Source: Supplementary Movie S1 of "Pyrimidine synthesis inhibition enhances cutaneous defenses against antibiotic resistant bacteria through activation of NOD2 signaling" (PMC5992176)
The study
The authors test PALA, a small molecule that inhibits the pyrimidine synthesis enzyme CAD, on primary normal human dermal fibroblasts (NHDF) and on pig and human skin explants. They ask whether it changes how these handle bacteria, and whether it affects the host cells themselves.

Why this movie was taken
It is the untreated control of an in vitro wound assay; a companion movie shows NHDF given 25 µM PALA. No bacteria are part of this assay as described. Cells were plated in two-well culture inserts (24,000 per well); after 24 hours the insert was removed, leaving a cell-free gap of 500 µm, and fresh medium was added. Single greyscale panel, transmitted light on an inverted microscope, no fluorescent marker described. One frame every 15 minutes for 27 hours (109 frames). No clock or scale bar is visible in the first and last frames; the gap width gives the scale.

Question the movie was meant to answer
How do untreated fibroblasts on either side of a cell-free gap behave over 27 hours, and does the gap area change?

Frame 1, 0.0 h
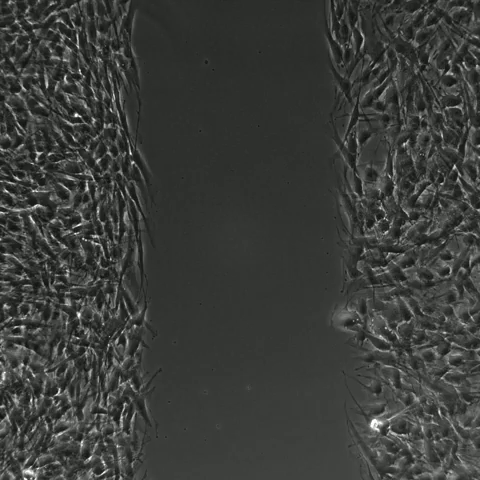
Two sheets of primary dermal fibroblasts, the cells that build and repair the skin's connective tissue, face each other across a bare 500 µm strip. Fibroblasts bordering open space normally polarise toward it: actin polymerisation pushes out a lamellipodium, integrins grip the substrate, and myosin II contraction pulls the rear forward. Unlike epithelial cells, they are only loosely coupled, so they tend to advance as individuals or streams, steered partly by contact inhibition of locomotion. Lifting the insert removes a barrier rather than cutting cells, so free space and fresh medium are probably the main cues, with little damage signalling. This untreated control sets the baseline for PALA; CAD inhibition would limit the nucleotides needed for DNA and RNA synthesis, and over 27 hours division could add to migration in filling the gap.

At this moment the cells are still arranged as the insert left them. Both sheets are crowded with spread and spindle-shaped cells, and the gap holds no cells. Many border cells, especially along the upper left margin, lie parallel to the edge, probably aligned by the former wall. A few already extend thin processes into the gap, but their bodies remain at the border. A bright, rounded cell in the right sheet could be dividing or dying; one frame cannot tell.

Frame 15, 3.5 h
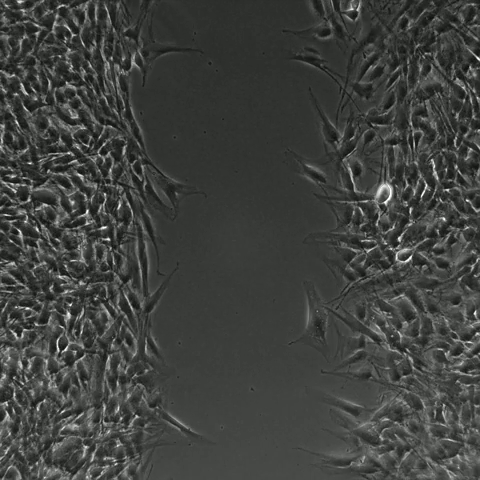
The border fibroblasts have switched from lying along the former wall to migrating into the free space. Their outlines change little in the first half hour; by about 2.2 h many on the right have turned outward and sent long processes into the gap, and their bodies follow. By 3.5 h the open area has fallen by about one seventh. The delay fits the time needed to rebuild polarity, probably through Rac-driven actin protrusion on the free side while neighbours suppress it behind. The advance is by individuals: the right margin has frayed into separate cells, whereas the left still has many wall-aligned cells and only a few leaders. One hazy, compact cell at the right edge flattened by about 1.2 h into a broad, spread cell and moved outward.

Rounded, bright cells come and go inside both sheets, which suggests mitosis. At the upper left margin one is followed further: it is a sphere at 3.0 h, elongated and two-lobed at 3.2 h and flat again by 3.5 h, as a dividing cell would be. Cells dividing this early would have copied their DNA before the gap opened, so the narrowing so far is mainly migration.

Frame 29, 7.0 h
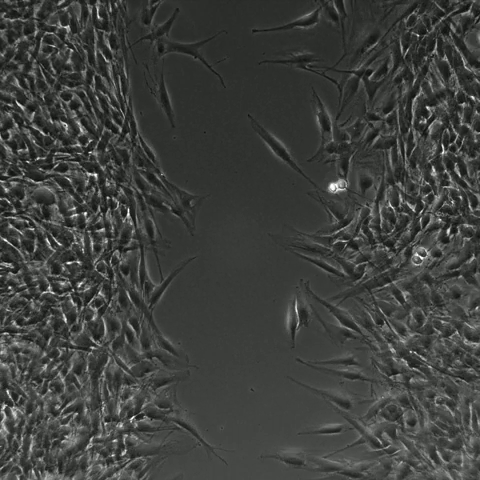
The fibroblasts are now both migrating and dividing at the front. The broad, spread cell leading the lower right margin retracts its edges, is a bright oval at 4.8 h and fully round at 5.0 h, becomes a tight doublet at 5.2 h, and re-spreads by 7.0 h as what look like two slender daughters side by side. Mitotic cells typically dismantle most adhesions and stiffen their actomyosin cortex, so crawling pauses while they divide. A pair forms behind the right margin at 5.5 h, and two further rounded pairs on the right at 7.0 h strengthen the earlier suggestion of mitosis. These cells had probably already passed through much or all of S phase before the gap opened, so release need not have triggered their division.

Migration still does most of the narrowing. One right-hand cell stretches into a long spindle, its body well into the gap and a thin tail reaching back. An upper left leader forks into two arms, probably competing protrusions, yet much of the left margin stays wall-aligned and advances little.

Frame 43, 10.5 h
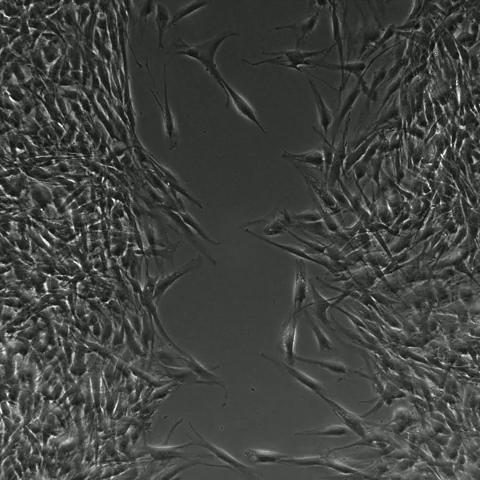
The first leaders from opposite sides now appear to meet, so migration is starting to bridge the gap before the sheets arrive. The right-hand spindle cell crawls steadily leftward, and between 10.0 and 10.5 h its thin tail lets go of the right margin, probably through myosin II contraction and adhesion disassembly at the rear. Its body now adjoins the lower arm of the forked left leader, which has pulled its own body clear of its sheet. In other fibroblasts, such contact can collapse the touching protrusion and repolarise the cell.

Division continues at both fronts. At the tip of the left stream, a cell is round at 8.8 h, a bright doublet at 9.2 h and re-spread by 10.0 h; a right-hand cell follows a similar course from 8.2 h. The earlier presumed daughters separate from side by side to nearly end to end, supporting mitosis. Behind the right leaders, many cells are now elongated toward the gap, suggesting that released crowding lets followers stream outward.

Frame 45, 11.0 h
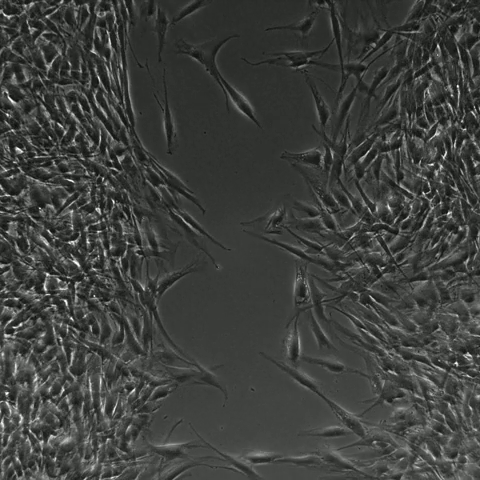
The gap is still narrowing by individual crawling, and contact between opposing leaders has not yet made them recoil. The right-hand spindle cell stays against the lower arm of the forked left leader. Its free tail shortens slightly, but it has not visibly repolarised away. Contact inhibition may take longer than this half hour, or the cells may be forming a transient adhesion. Near the bottom, a right-hand leader reaches the process of a left-hand cell, probably beginning a second bridge, although overlap and true adhesion look alike here.

The middle left stream makes the clearest advance: its foremost tip extends while its followers remain aligned behind it, which suggests they share a guidance axis. Below it, the margin stays concave between two protruding groups, as if the elongated edge cells were held taut between anchored ends. No clear new division is visible at the front, so migration explains this interval's small gain.

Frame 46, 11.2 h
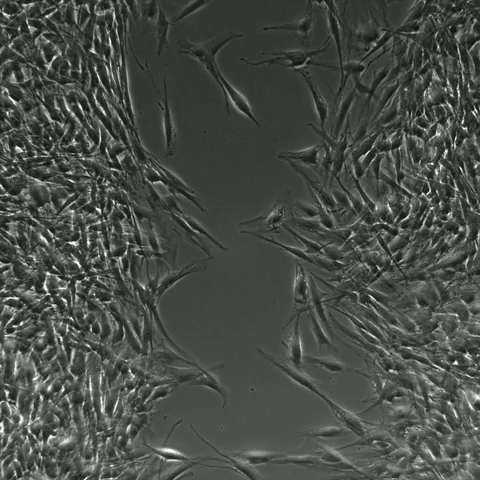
The fibroblast fronts are probing rather than moving in bulk, and one cell may be preparing to divide. The middle left stream's two foremost tips pull back slightly, so the extension noted at 11.0 h was at least partly temporary. Such cycles are expected when actin-driven extension outpaces adhesion: weakly anchored tips retract under myosin tension. The lower tip now lies close to the broad process of the fan-shaped cell below, whose edge has spread outward, but contact is uncertain. Several right-hand leaders push their tips slightly farther into the gap.

Near the bottom of the left margin, a spread cell has drawn into a compact, bright spindle still tethered by thin processes. The brightness suggests a thicker body, as in early mitotic rounding, though a strong contraction could look similar; doublet formation would distinguish them.

The upper bridging pair stays in contact, with the right-hand cell's free tail shortening a little more and still no clear recoil.

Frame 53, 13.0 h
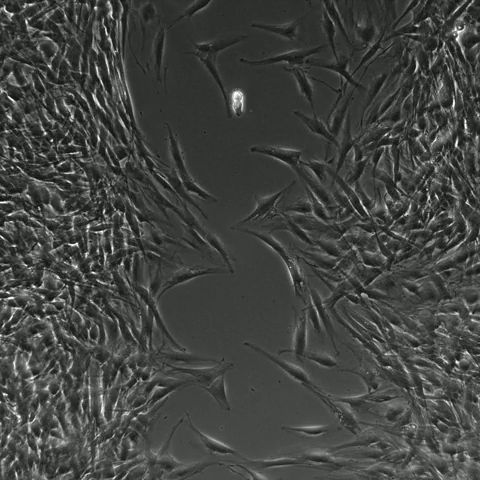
Division now interrupts migration at several points along the front, including one half of the upper bridge. The right-hand bridging cell draws in its tail by 12.0 h, is a detached-looking sphere at 12.5 h, and by 13.0 h is an elongated, constricted pair, so it is probably in cytokinesis. The tail shortening I had weighed as a possible contact response was therefore more likely early mitotic rounding. The forked leader keeps its arm beside it, so contact inhibition remains untested here.

The compact cell at the lower left rounds by 11.5 h and has re-spread or merged with its neighbours by 12.5 h, which favours mitosis, though daughters are unresolved. Within the middle left stream another cell rounds, forms a doublet at 11.8 h and flattens by 12.0 h.

Non-dividing cells keep crawling. A solitary left fibroblast moves down to align with the stream, probably guided by contact, while the fan-shaped cell's process extends to the stream's foremost tip. A right-hand leader also pushes farther into the gap.

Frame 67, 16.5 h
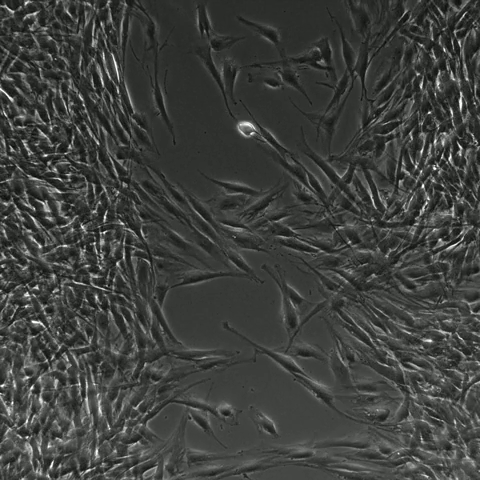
The two fibroblast populations have now joined across the middle of the gap. The left stream slides diagonally forward while right-hand cells crawl toward it; opposing tips first touch at about 14.2 h, and the channel stays closed from about 15.5 h. Open area falls by about a fifth over this 3.5 h and is left as an upper, a middle and a lower pocket. Many cells at the junction share one diagonal axis, suggesting that contact guides them alongside one another rather than simply repelling them. Between the middle and lower pockets, a right-hand leader now crosses a left-hand process and still extends forward, so any contact inhibition here is weak or slow.

The upper bridging cell completes division. By 13.2–13.5 h its two daughters are flattening against each other, and they then crawl apart, one back along the forked leader's arm and the other to the leading right-hand cell. A thin strand between them stretches until 14.5 h and is gone by 14.8 h, probably the cytokinetic bridge giving way. At 16.5 h the older right-hand leader has rounded, with the slender daughter still beside it, so mitotic rounding is likely.

The concave left margin and upper left edge barely advance, so closure is uneven.

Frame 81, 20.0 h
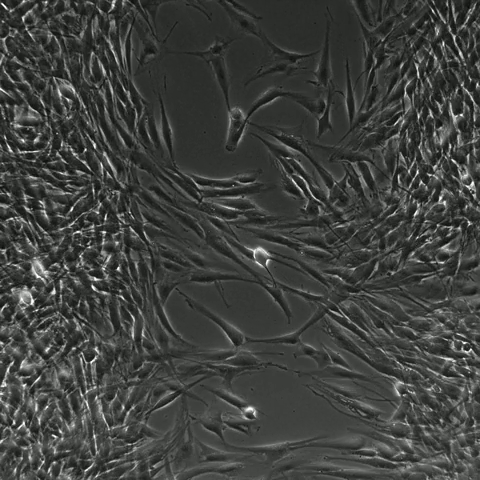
The fibroblasts divide often now while they go on closing space: over this 3.5 h the open area falls by about a quarter, mostly in the middle and lower pockets, while the upper one changes little. The rounded right-hand leader is two-lobed at 17.0 h and flat by 17.5 h, completing mitosis. On the bridge's upper edge, a spindle cell is a sphere by 17.5 h and leaves two parallel, daughter-like cells by 18.2 h. Right of the middle pocket two neighbours round from 18.2 h, one becoming a doublet by 18.8 h. Behind the upper leader another rounds at 19.2 h and re-spreads by 19.5 h, and in the lowest pocket a sphere at 19.2 h is lobed by 19.8 h.

Given typical S and G2 lengths, cells dividing this late probably made at least some of their DNA after the gap opened, so unlike the early divisions these could depend on nucleotide supply during the assay.

The middle-pocket leader shifts its body to the pocket's lower edge by 19.5 h, its long process lying across the open space. Two cells lie side by side at the tip in the upper pocket. From 19.0 h the outer one shortens, and at 19.2–19.5 h it is thick and bright while its neighbour slides beneath it, through contraction or partial rounding.

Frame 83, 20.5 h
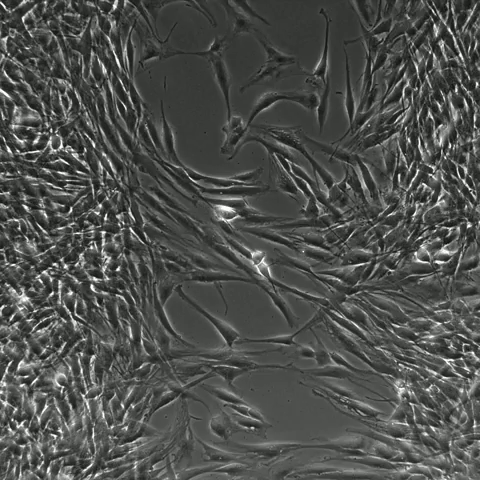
The fibroblasts spend this half hour dividing and reshaping, while the open pockets scarcely shrink. On the diagonal bridge, the bright, tapered cell unresolved at 20.0 h becomes a sphere by 20.2 h and a constricted doublet by 20.5 h, so it is very probably in cytokinesis. It keeps thin processes attached to its surroundings; such retraction fibres can orient the spindle in other cells, and the two lobes do lie roughly along the bridge's axis. Just above, another cell thickens at 20.2 h and is bright and compact by 20.5 h, possibly entering mitosis.

In the lowest pocket, the cell that was lobed at 19.8 h flattens between 20.0 and 20.2 h into slender, adjacent profiles, consistent with daughters re-spreading.

The two overlapping cells at the tip in the upper pocket spread into one irregular, lobed outline with two darker centres. Neither passes through a clear sphere or doublet here, so contraction and re-spreading of two cells fits better than mitosis. A nearby cell retracts its rightward process, so local protrusion is still offset by withdrawal.

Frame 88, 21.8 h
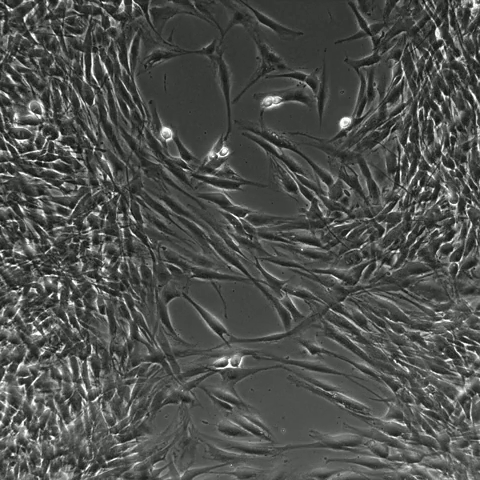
The fibroblasts around the gap enter a cluster of divisions, and the open area falls only slightly meanwhile. The bridge doublet re-spreads by 20.8 h. The compact cell above it becomes a doublet, then flattens by 21.0 h, as expected for mitosis. An elongated upper-pocket cell withdraws its long tail, rounds at 20.8 h, doubles at 21.0 h and spreads again by 21.2 h. Two more doublets, beside the arched cell of the upper pocket and above the lowest pocket, and fresh spheres on both margins of the upper pocket follow by 21.8 h. Cells that round give up cover for a time, which may be why so little space is gained. The cluster could reflect G1 cells stimulated by free space and fresh medium about 20 h earlier, but one interval cannot show it.

The overlapping pair in the upper pocket lets go of its right-hand neighbours and moves down to the left stream by 21.2 h. A rounded body is then visible beside an elongated one, and by 21.8 h both are small and bright. Because two cells were already present, these need not be daughters; contraction is as likely as mitosis.

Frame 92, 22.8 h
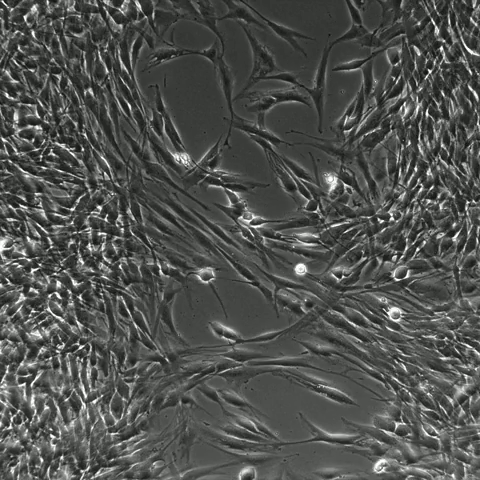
The fibroblasts keep dividing around the gap, yet the upper pocket clearly shrinks: its open area falls by roughly a fifth in this hour as cells stretch along its rim and extend across it. Division briefly enlarges the middle pocket instead. There the slender fibroblast spanning it withdraws its long process and rounds by 22.0 h, forms a doublet at 22.5 h, and by 22.8 h is flattening on the pocket's lower edge. That round trip of under an hour fits mitosis, with adhesions dismantled and then rebuilt by the daughters.

The two small bright bodies at the foot of the upper pocket re-spread by 22.2 h into adjacent slender cells. They were viable, but since two cells were there beforehand, division is not shown. Both margin spheres also flatten; the left one leaves two parallel, daughter-like cells reaching into the pocket. Below them, another cell rounds at 22.5 h and is lobed and irregular by 22.8 h, as is one on the right; late cytokinesis with blebbing is likely, but death is not excluded.

New spheres on the bridge and right sheet suggest more divisions. Rounding therefore costs cover locally while spreading wins it elsewhere.

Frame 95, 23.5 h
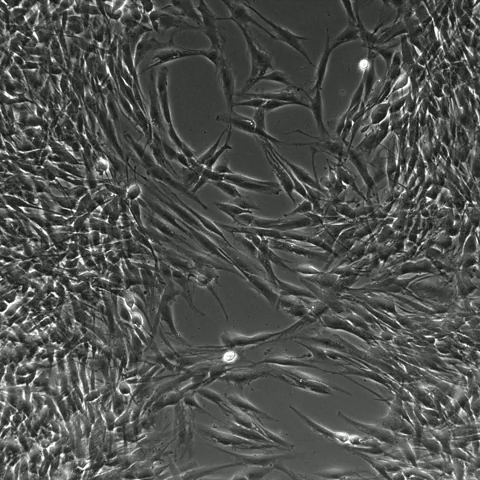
The fibroblasts are still dividing around the pockets, and most of the earlier spheres have re-spread. The bridge sphere becomes a doublet at 23.2 h and flattens by 23.5 h, as expected for mitosis. Both lobed, blebbing cells left uncertain at 22.8 h flatten within about half an hour, which favours late cytokinesis over death.

New divisions take up some of the cover just gained. The lower-right leader withdraws the process that had spanned the lower pocket, thickens, and becomes a doublet by 23.5 h while keeping one long tether. In the upper right, a spindle cell pulls in its free arm and becomes a sphere, and on the strip between the middle and lowest pockets another rounds at 23.2 h.

One cell on the middle pocket's upper edge is less clear: compact at 22.8 h and a sphere at 23.0 h, it is small and lobed at 23.2 h and a faint, irregular patch by 23.5 h, its tether unchanged. Rapid mitotic exit is likely, but death or detachment is possible. Along the upper pocket's left margin, slender daughter-like cells lengthen upward, so their growth follows the edge more than it closes the pocket.

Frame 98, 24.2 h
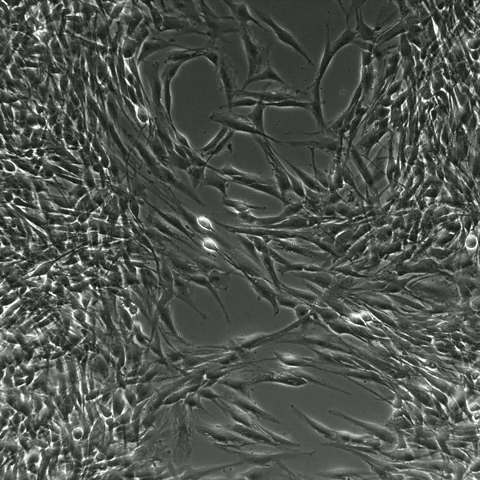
The fibroblasts keep dividing along the bridge and pocket rims, and cells that had rounded are quickly regaining adhesion, so the open area falls by about a tenth in this three-quarters of an hour. The upper-right sphere shrinks and flattens by 24.2 h without a clear doublet. The one between the middle and lowest pockets is two-lobed as it flattens at 23.8 h, which supports mitosis. The lower-right leader re-spreads into a long, beaded profile, restoring cover there. Above the bridge, another cell rounds at 23.8 h, becomes lobed at 24.0 h and is flat by 24.2 h, consistent with a quick mitotic exit.

The uncertain cell on the middle pocket's upper edge now has a spread body and a thin lamella, so re-spreading fits better than death.

Two neighbouring bridge spindles contract within 15 minutes into bright teardrops, each keeping its own tail. They were separate cells at 24.0 h, so this is probably paired mitotic entry, perhaps by sisters in step, rather than one doublet.

Along the upper pocket's left rim, a slender cell reaches the cell at its top, nearly encircling space that remains open.

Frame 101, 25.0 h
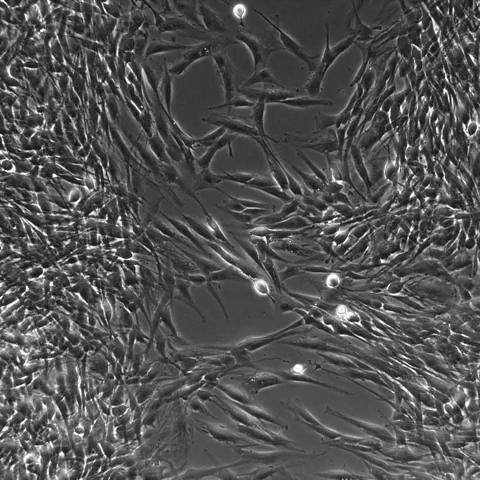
The fibroblasts continue dividing along the bridge, while contacts around the upper pocket are released. The paired bridge teardrops become two separate spheres at 24.5 h; by 24.8 h the upper is two-lobed and the lower is already flattening into slender bodies, and by 25.0 h both sites have re-spread along the bridge's axis. This supports near-synchronous mitosis, although sisterhood is still a guess. As they finish, the spindle ahead of them on the middle pocket's right rim contracts, and a right-hand neighbour rounds up, so new cells are probably entering mitosis.

Two others are less certain. The cell at the top stays round and tethered from 24.5 h, while the one above the lowest pocket becomes small and compact without a clear doublet. Mitosis is likeliest, but death is possible for the smaller one.

Around the upper pocket, the arched cell straightens away from the left rim, and the forked right-hand cell withdraws its lower arm by 25.0 h. Their enclosure was therefore temporary, but the open area there stays about the same, so protrusion elsewhere roughly offsets these withdrawals.

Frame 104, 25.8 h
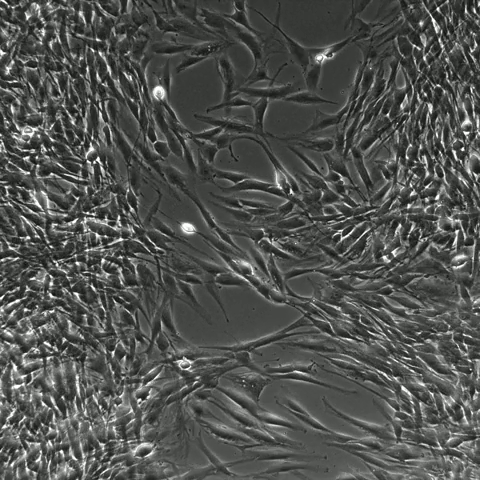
The fibroblasts complete one set of divisions and start another, and as cells re-spread the pockets close visibly: open area falls by about a fifth in this three-quarters of an hour, in the upper and lowest pockets, while the middle one hardly changes. The two uncertain cells from 25.0 h re-spread by 25.5 h: the one at the top after elongating, the small one above the lowest pocket through an irregular, flattening shape. Recovery argues against death and favours mitosis, though their daughters are unresolved. The right-hand sphere becomes lobed at 25.2 h and flattens by 25.5 h, while the middle-pocket rim cell stays round until 25.2 h and then flattens along the bridge.

In the upper right, part of the forked profile thickens at 25.2 h, is a sphere by 25.5 h and is two-lobed by 25.8 h. The withdrawal of its lower arm was therefore probably mitotic entry. A spread body remains below it, so the fork may have been two overlapping cells.

A sphere on the upper pocket's left rim and a tethered teardrop on the bridge are probably next to divide.

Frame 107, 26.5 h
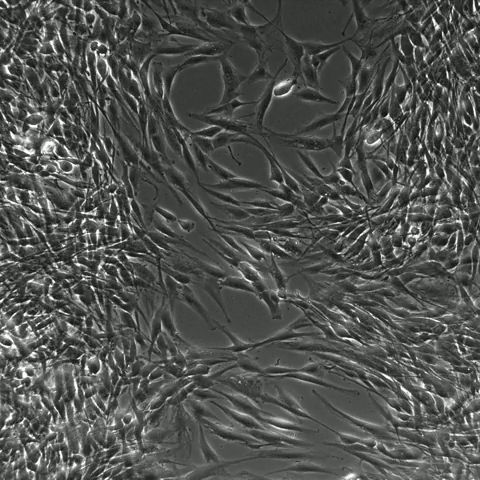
The fibroblasts finish another round of divisions, and cells at the middle pocket's rim reach into open space. The bridge teardrop suspected at 25.8 h becomes two separate spheres by 26.0 h. By 26.5 h one daughter is a slender spindle and the other has a fan-like edge, with a thin strand between them that may be a late cytokinetic bridge or just a process. At the bridge's lower end, a cell rounds by 26.0 h, doubles by 26.2 h and re-spreads by 26.5 h. A blunt protrusion beside it advances into the middle pocket, but it is already growing while the doublet is round, so it probably belongs to a neighbour. From the pocket's lower edge, the spanning cell sends up a side branch that meets a left-hand process by 26.5 h, trimming the space.

The upper-right doublet and left-rim sphere flatten too, supporting mitosis, although the latter's doublet was missed. An upper-pocket spindle thickens into a bright oval, probably entering division.

Rounded cells and apparent pairs also appear deep in the left sheet, so division does not require a free edge; fresh medium may contribute. The pockets remain open.

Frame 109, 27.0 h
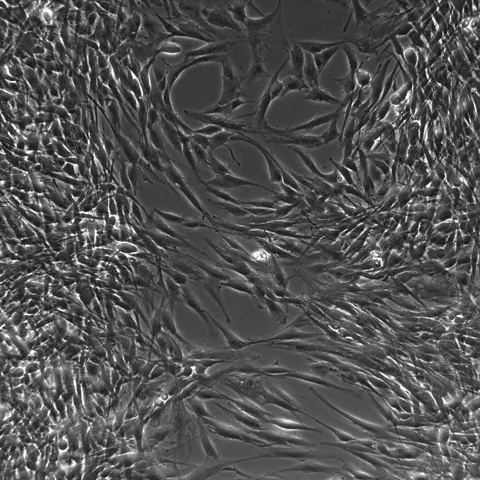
The fibroblasts end the recording still dividing, with the gap bridged but not closed. The upper-pocket oval becomes irregular and lobed by 26.8 h and re-spreads by 27.0 h as two adjoining cells, so the suspected division now looks sound. On the bridge, a cell is a sphere at 26.8 h and a doublet at 27.0 h, probably in cytokinesis. The fan-edged daughter from 26.5 h narrows within 15 minutes and lies end to end with its presumed sister, suggesting that its broad protrusion gave way to an elongated, polarised shape. Other cells round on the upper pocket's rims, but their fate lies beyond the movie.

The cell on the middle pocket's lower edge and the left-hand process it met now form a continuous strand, splitting that pocket in two; the upper space is likewise cut into small openings. Across 27 h the open area falls to about 15% of its starting value (10–22%, depending on how closely cell edges are drawn). Individual crawling probably did most of this, with division adding cells inside the former gap, most visibly after about 18 h. CAD inhibition might act on that late, DNA-demanding division, but this control alone cannot show it.

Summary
Dermal fibroblasts fill open space by polarising toward it, extending actin-driven protrusions, gripping the substrate and pulling their rear forward; division then adds cells. These molecular steps are known from other work and were not labelled here. At 0 h, crowded sheets border an empty strip, many edge cells lying along it. By 2–3.5 h, border cells turn outward and advance as individuals, especially on the right. The first opposing leaders appear to meet by 10.5 h. The left stream and right-hand cells touch at about 14.2 h and stay joined from about 15.5 h, forming a diagonal bridge between open pockets. Division is visible at the edge from about 3 h, when a left-margin sphere becomes two-lobed and flattens, and at 5 h in a leading cell. In the former gap, rounding becomes much commoner after about 18 h, partly because more cells are there. Rounding cells briefly give up cover, but re-spreading regains it, and the pockets keep shrinking. At 27 h, the populations are joined, but several small pockets remain open.

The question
Untreated fibroblasts leave both margins, crawl into the gap, meet, align and divide. The gap area clearly falls: relative to 0 h, about 63% remains open at 11.0 h, 45% at 16.5 h, 33% at 20.0 h and 15% at 27.0 h (10–22% depending on how closely cell edges are drawn). Closure slows only modestly and does not stall: after 20 h the remaining space still roughly halves, in spite of local retraction and mitotic rounding. It is uneven in place and incomplete. The movie answers the question clearly for this one field, but it cannot separate the contributions of migration and division exactly. In the companion PALA movie the gap also narrows, leaving about a third open at 27 h (roughly 23–40%) from a slightly wider start; one field each cannot establish a drug effect.

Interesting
First, by an approximate automatic count, rounding across the field dips at about 12–18 h and is two to three times commoner by 21–27 h, after an earlier peak near 3–9 h. It includes the left sheet's interior. Fresh medium or relieved crowding may have released G1 cells into the cycle. The companion PALA movie shows a similar late rise, with rounded pairs in its gap, so late division was not visibly abolished there; in other human fibroblast lines, salvage of nucleosides such as uridine from the medium lessens sensitivity to PALA [PMC2222738]. Individual mitoses are well supported; the cause of the waves is a guess. Count mitoses by hand in several fields, pulse with EdU, and compare medium change without a gap and PALA with dialysed serum.

Second, cells from opposite sides align into a shared diagonal bridge from about 15–16 h, and one leader crosses another cell's process without obvious recoil. Contact guidance may outweigh repulsion here. The alignment is clear, its mechanism uncertain. Track cells, image fibronectin and N-cadherin, and deplete each.

Third, two neighbouring bridge cells contract together at 24.2 h and re-spread as apparent pairs by 25.0 h. They may be sisters with matched cycles, or neighbours by chance. The near-synchrony is fairly secure, sisterhood is not. Label nuclei, trace lineages and compare sister timing with that of unrelated neighbours.

